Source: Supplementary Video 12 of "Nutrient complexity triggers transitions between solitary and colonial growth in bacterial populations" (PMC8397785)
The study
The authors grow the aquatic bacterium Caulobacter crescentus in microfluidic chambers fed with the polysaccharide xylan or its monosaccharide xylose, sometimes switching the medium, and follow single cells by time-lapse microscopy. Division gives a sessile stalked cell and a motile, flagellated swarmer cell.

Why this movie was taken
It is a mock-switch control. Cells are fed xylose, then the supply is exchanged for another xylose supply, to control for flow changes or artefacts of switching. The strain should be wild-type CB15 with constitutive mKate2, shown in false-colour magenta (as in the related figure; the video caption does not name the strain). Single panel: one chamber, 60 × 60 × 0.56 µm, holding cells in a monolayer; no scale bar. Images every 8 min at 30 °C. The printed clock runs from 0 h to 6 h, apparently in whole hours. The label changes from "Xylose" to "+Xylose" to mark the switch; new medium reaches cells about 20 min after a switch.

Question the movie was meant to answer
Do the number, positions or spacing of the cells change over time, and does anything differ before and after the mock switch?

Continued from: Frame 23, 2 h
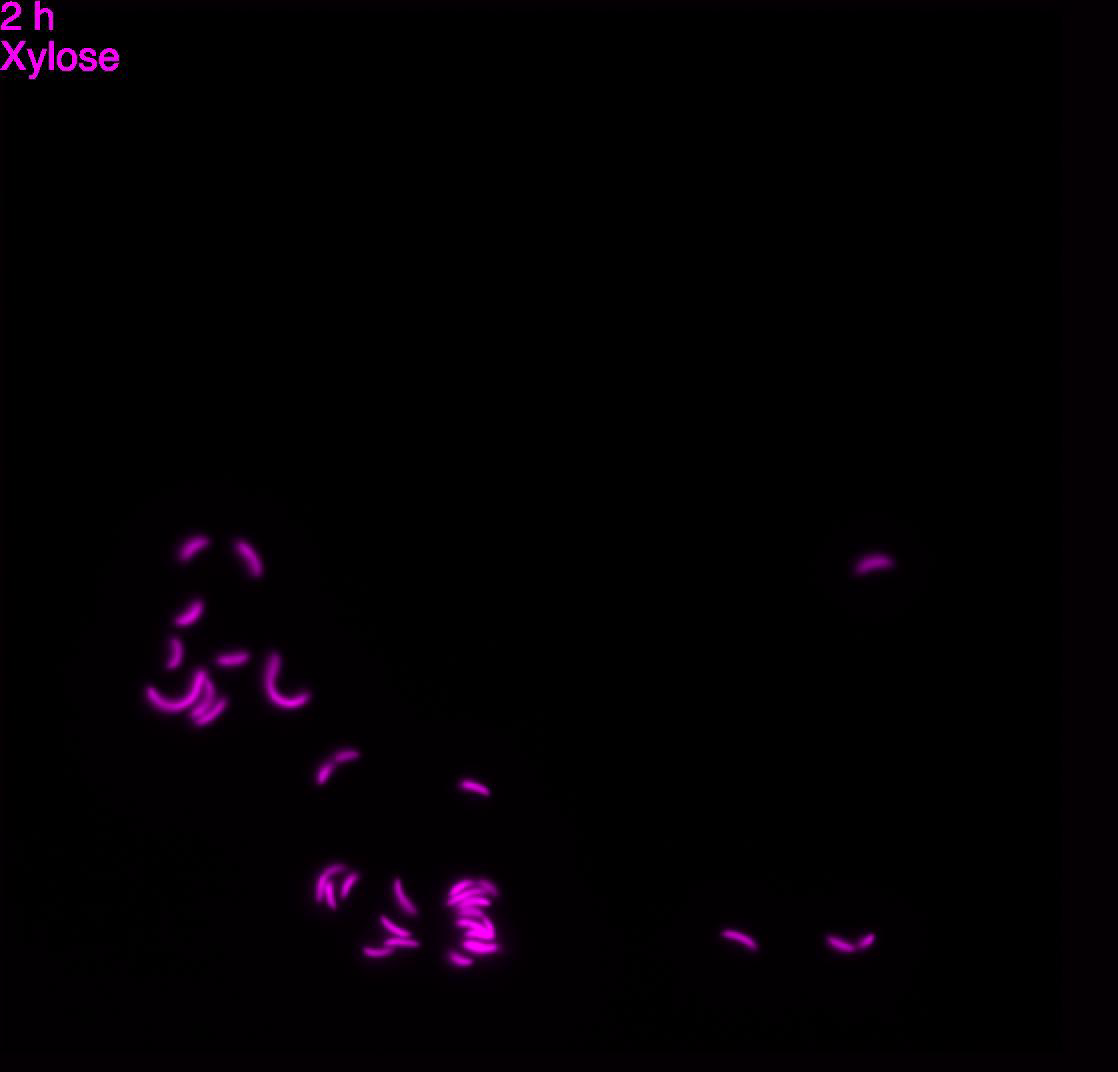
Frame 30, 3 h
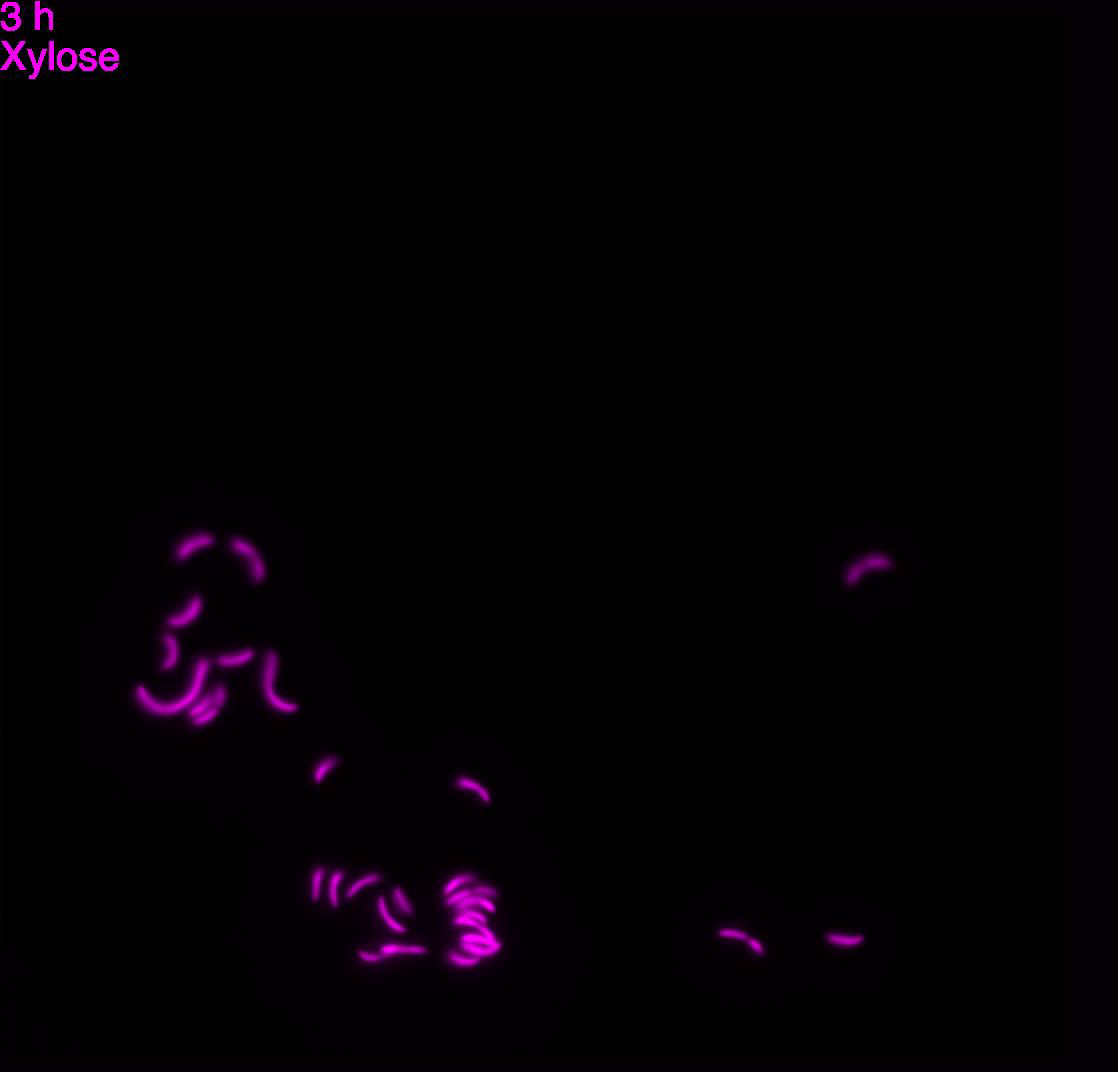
The resident cells are back in a mostly growing phase, and the daughters they do complete are still leaving, so cell number slips slightly while the remaining cells lengthen. The pair between the two groups and the linked pair at the far lower edge each lose a partner early, and the survivors stay put and elongate. The arched cell over the fan goes too, leaving three side by side.

The J-shaped cell is the most informative: it regrows into a U, pinches near the tip, then loses that short segment and is a J again. This second round supports an elongated cell that divides near one end while its longer part stays, probably attached. Beside the stack, a cell kinks at its waist and leaves one short daughter. The C's detached segment has held position, so it too is probably anchored.

A cell near the far lower edge now has a clear off-centre constriction, as *Caulobacter*'s unequal division would produce. Xylose is still unswitched, so this cycle of growth and release remains baseline.

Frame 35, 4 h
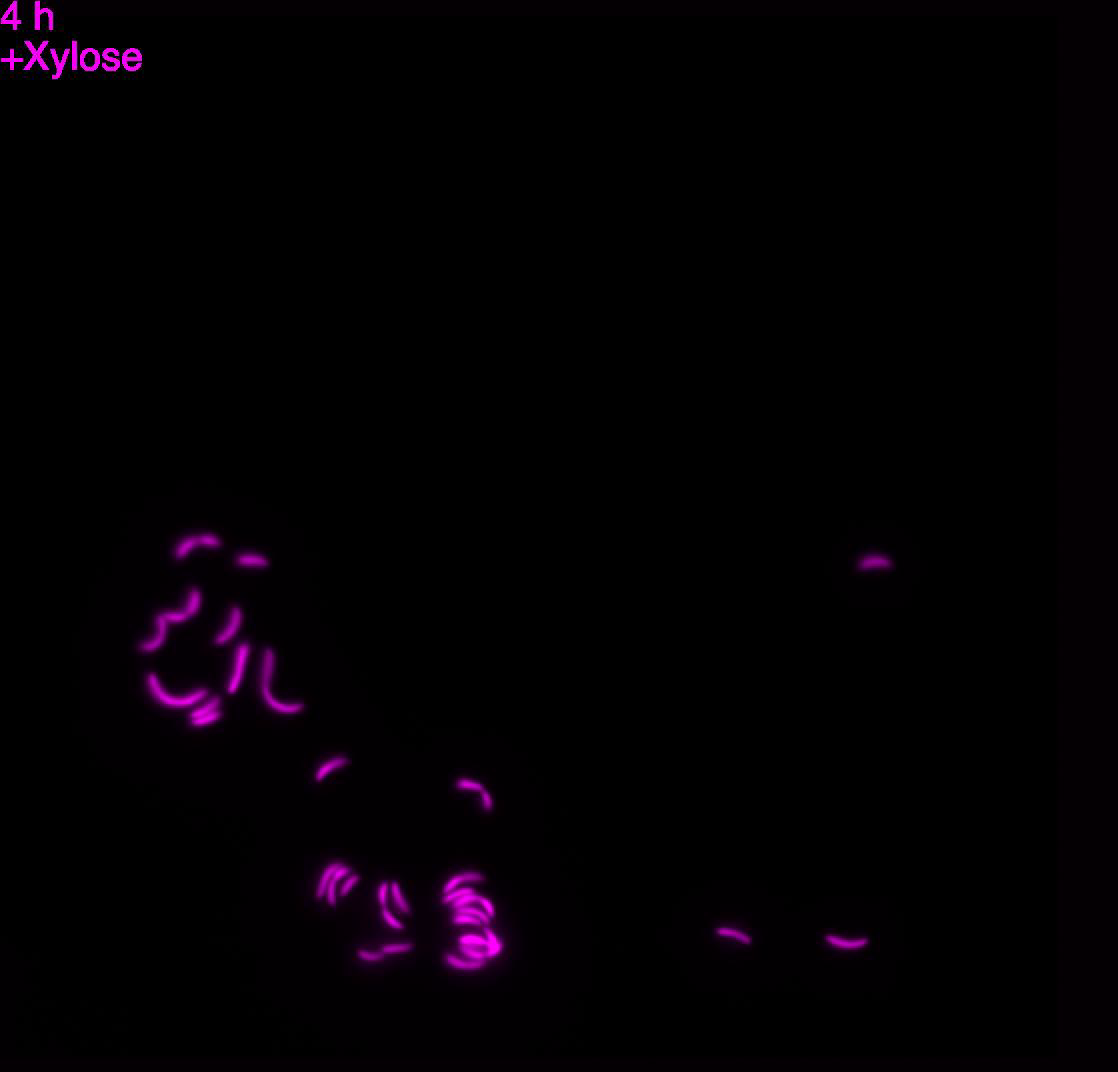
The residents again divide in close succession, and swarmer loss nearly balances the new daughters. The far isolated cell is clearest: its bent body separates into two cells with a gap between them, and 8 min later only one remains, consistent with swarmer departure. The linked pair at the far lower edge and the right-hand cell atop the upper group also end as single short cells.

Retention occurs too. The C narrows where its straight arm meets its curved base, then splits, leaving both long daughters side by side. Its earlier short segment abruptly pivots about 2 µm away but stays local, so "held position" was too strong; a one-pole tether is possible. At the left, two short cells meet end to end, showing that such chains need not be sisters. The lone cell above the stack now kinks at a constriction.

The mock switch is marked only now. With a delay of about 20 min, the new xylose should not yet have reached these cells, so these events are baseline.

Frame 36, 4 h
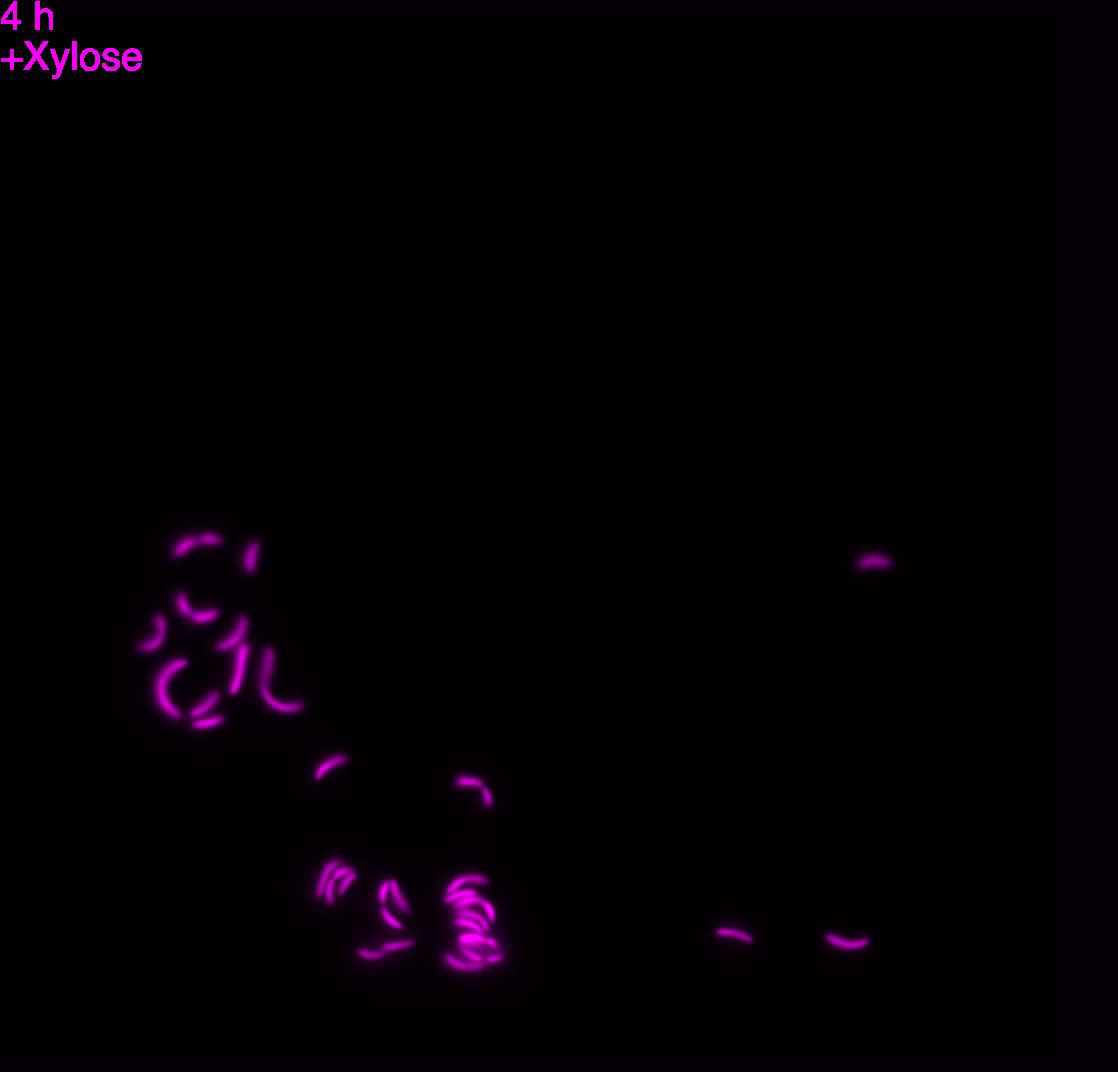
The residents are mainly reorienting, with no clear net gain or loss of cells. In the upper group, the end-to-end chain breaks: its constricted cell swings roughly a quarter turn and its neighbour stays put, so that contact was probably touching rather than a shared septum. The long curved cell below turns so that its open side faces its neighbours, and the short cell near the top also turns upright. Both ends of each turned cell shift, which weakens the one-pole tether idea for these cells, although 8 min sampling hides the path. Flagellar motion of late-dividing or unattached cells, or gentle flow, could drive the turning.

The short pair beneath splays open, and in the stack the overlapping lower cells now resolve into short separate bodies, perhaps after division. The J and the distant isolated cells hold position, arguing against a chamber-wide flow jolt. The exchanged xylose has probably not yet reached the cells.

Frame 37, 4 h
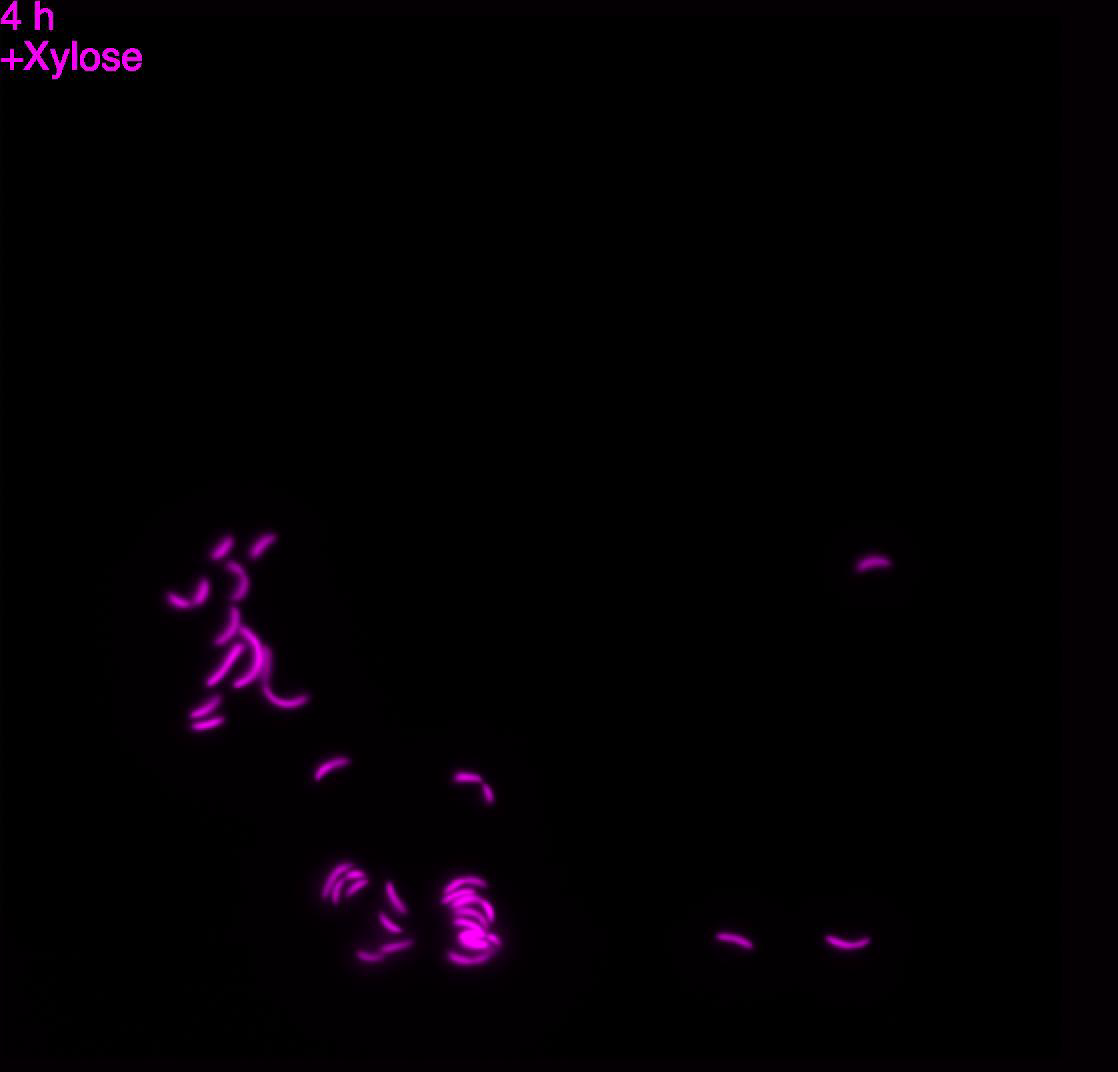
The upper group rearranges more in this 8 min than in any earlier step, and with at least one daughter departing from the clusters, division again brings little net gain. The long curved cell now seems to lie on the other side of the straight cell with its opening reversed, if its size identifies it correctly. That is about 5 µm within one 8 min step, so it is unlikely to be firmly held by either pole. The straight cell instead pivots around its upper end, which revives a one-pole holdfast tether for this cell. The top chain becomes one short cell; its partner probably left or moved, but nearby displacements prevent tracing.

In the middle group, one arm of the inverted V disappears, consistent with swarmer release. The fan's inner cells separate more clearly, and the linked pair above the stack narrows further. The stack's lower cells overlap again, so my suggestion of division there remains uncertain.

The J, the short pair and the distant cells hold position. The new xylose is only now due, but that does not clear the exchange: a pressure or flow pulse from swapping the supply could reach loosely held cells before the new sugar does.

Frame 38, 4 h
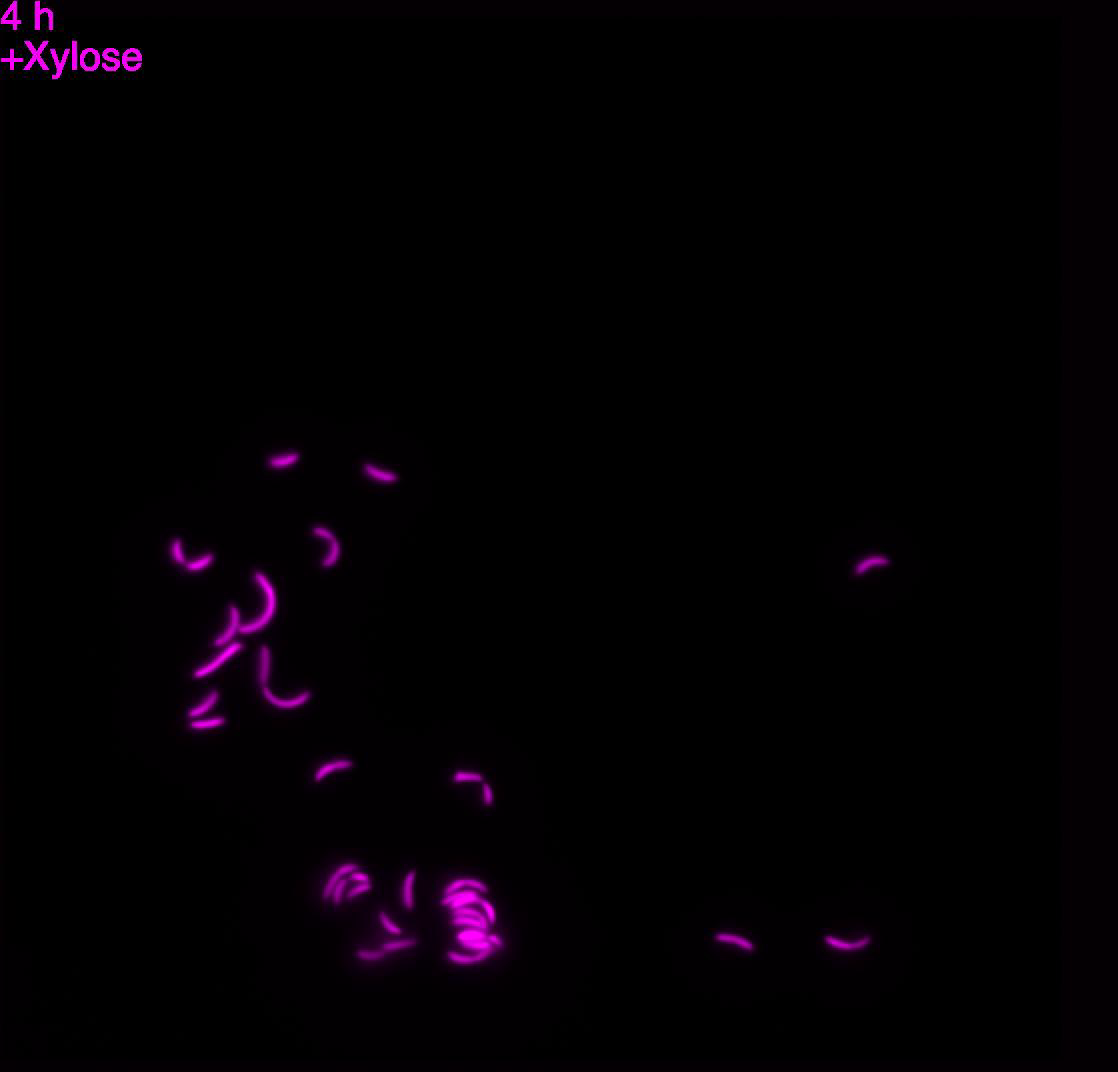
The upper group loosens and spreads into open space with no clear change in cell number, so this step is about mechanical release rather than growth. The two short cells at its top and the arched cell below them appear to have moved roughly 5 to 8 µm. The long curved cell shifted less, if nearest matches are right. The joined V-pair moves and turns but stays joined, as expected of daughters still connected or stuck together. Between the middle group and the stack, a short cell also shifts by about 2 µm toward the stack, so the loosening is not confined to the upper group.

The shared outward direction suggests a common push, perhaps gentle local flow or a loosened attachment, more than independent swimming. This comes within about half an hour of the marked exchange, around the expected arrival of the new xylose, so a flow effect of the switch cannot be excluded. However, the stack, the short pair and the distant cells barely move, which argues against a jolt strong enough to shift attached cells.

The straight cell stays near its old place, probably tethered. The J, now clear of its neighbour, narrows where arm meets base, suggesting late division or two touching cells.

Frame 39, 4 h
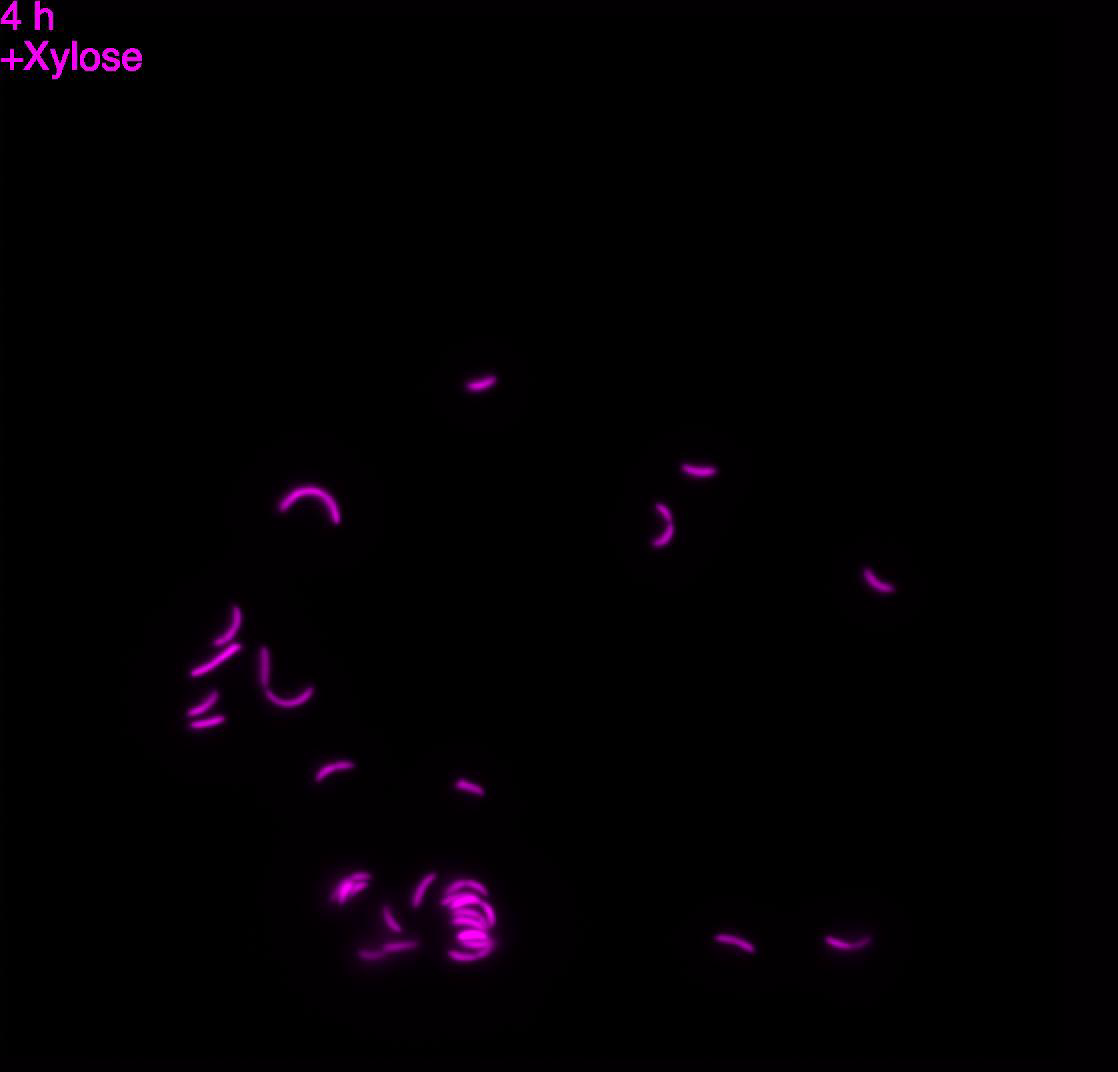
The unattached cells scatter across the chamber while the attached core stays put, so this step continues the dispersal and lowers the local count by a few cells. The long curved cell drifts about 6 to 7 µm outward and turns, confirming that it is untethered. Short cells now lie far out in open space, and a constricted one near them could be the arched cell or the joined V-pair. If nearest matches hold, some moved roughly 20 µm. Their shared direction still favours gentle flow acting on loose cells, with swimming possible. The exchanged xylose has probably arrived, so a flow effect from the switch remains open.

The disturbance is wider than the upper group. The far isolated cell, which had kept its place and angle between divisions, swings by about 1.7 µm at one end. The end that swings is the one that had stayed fixed while the cell grew and shed daughters from the other, so a simple holdfast at that pole does not explain it. The fan's cells collapse onto each other in the same step, so their number is unclear, and the short cell beside the stack shifts again.

The lower straight cell, its curved neighbour, the short pair and the J barely move. The linked pair above the stack keeps only one short cell, probably a stalked daughter after swarmer release.

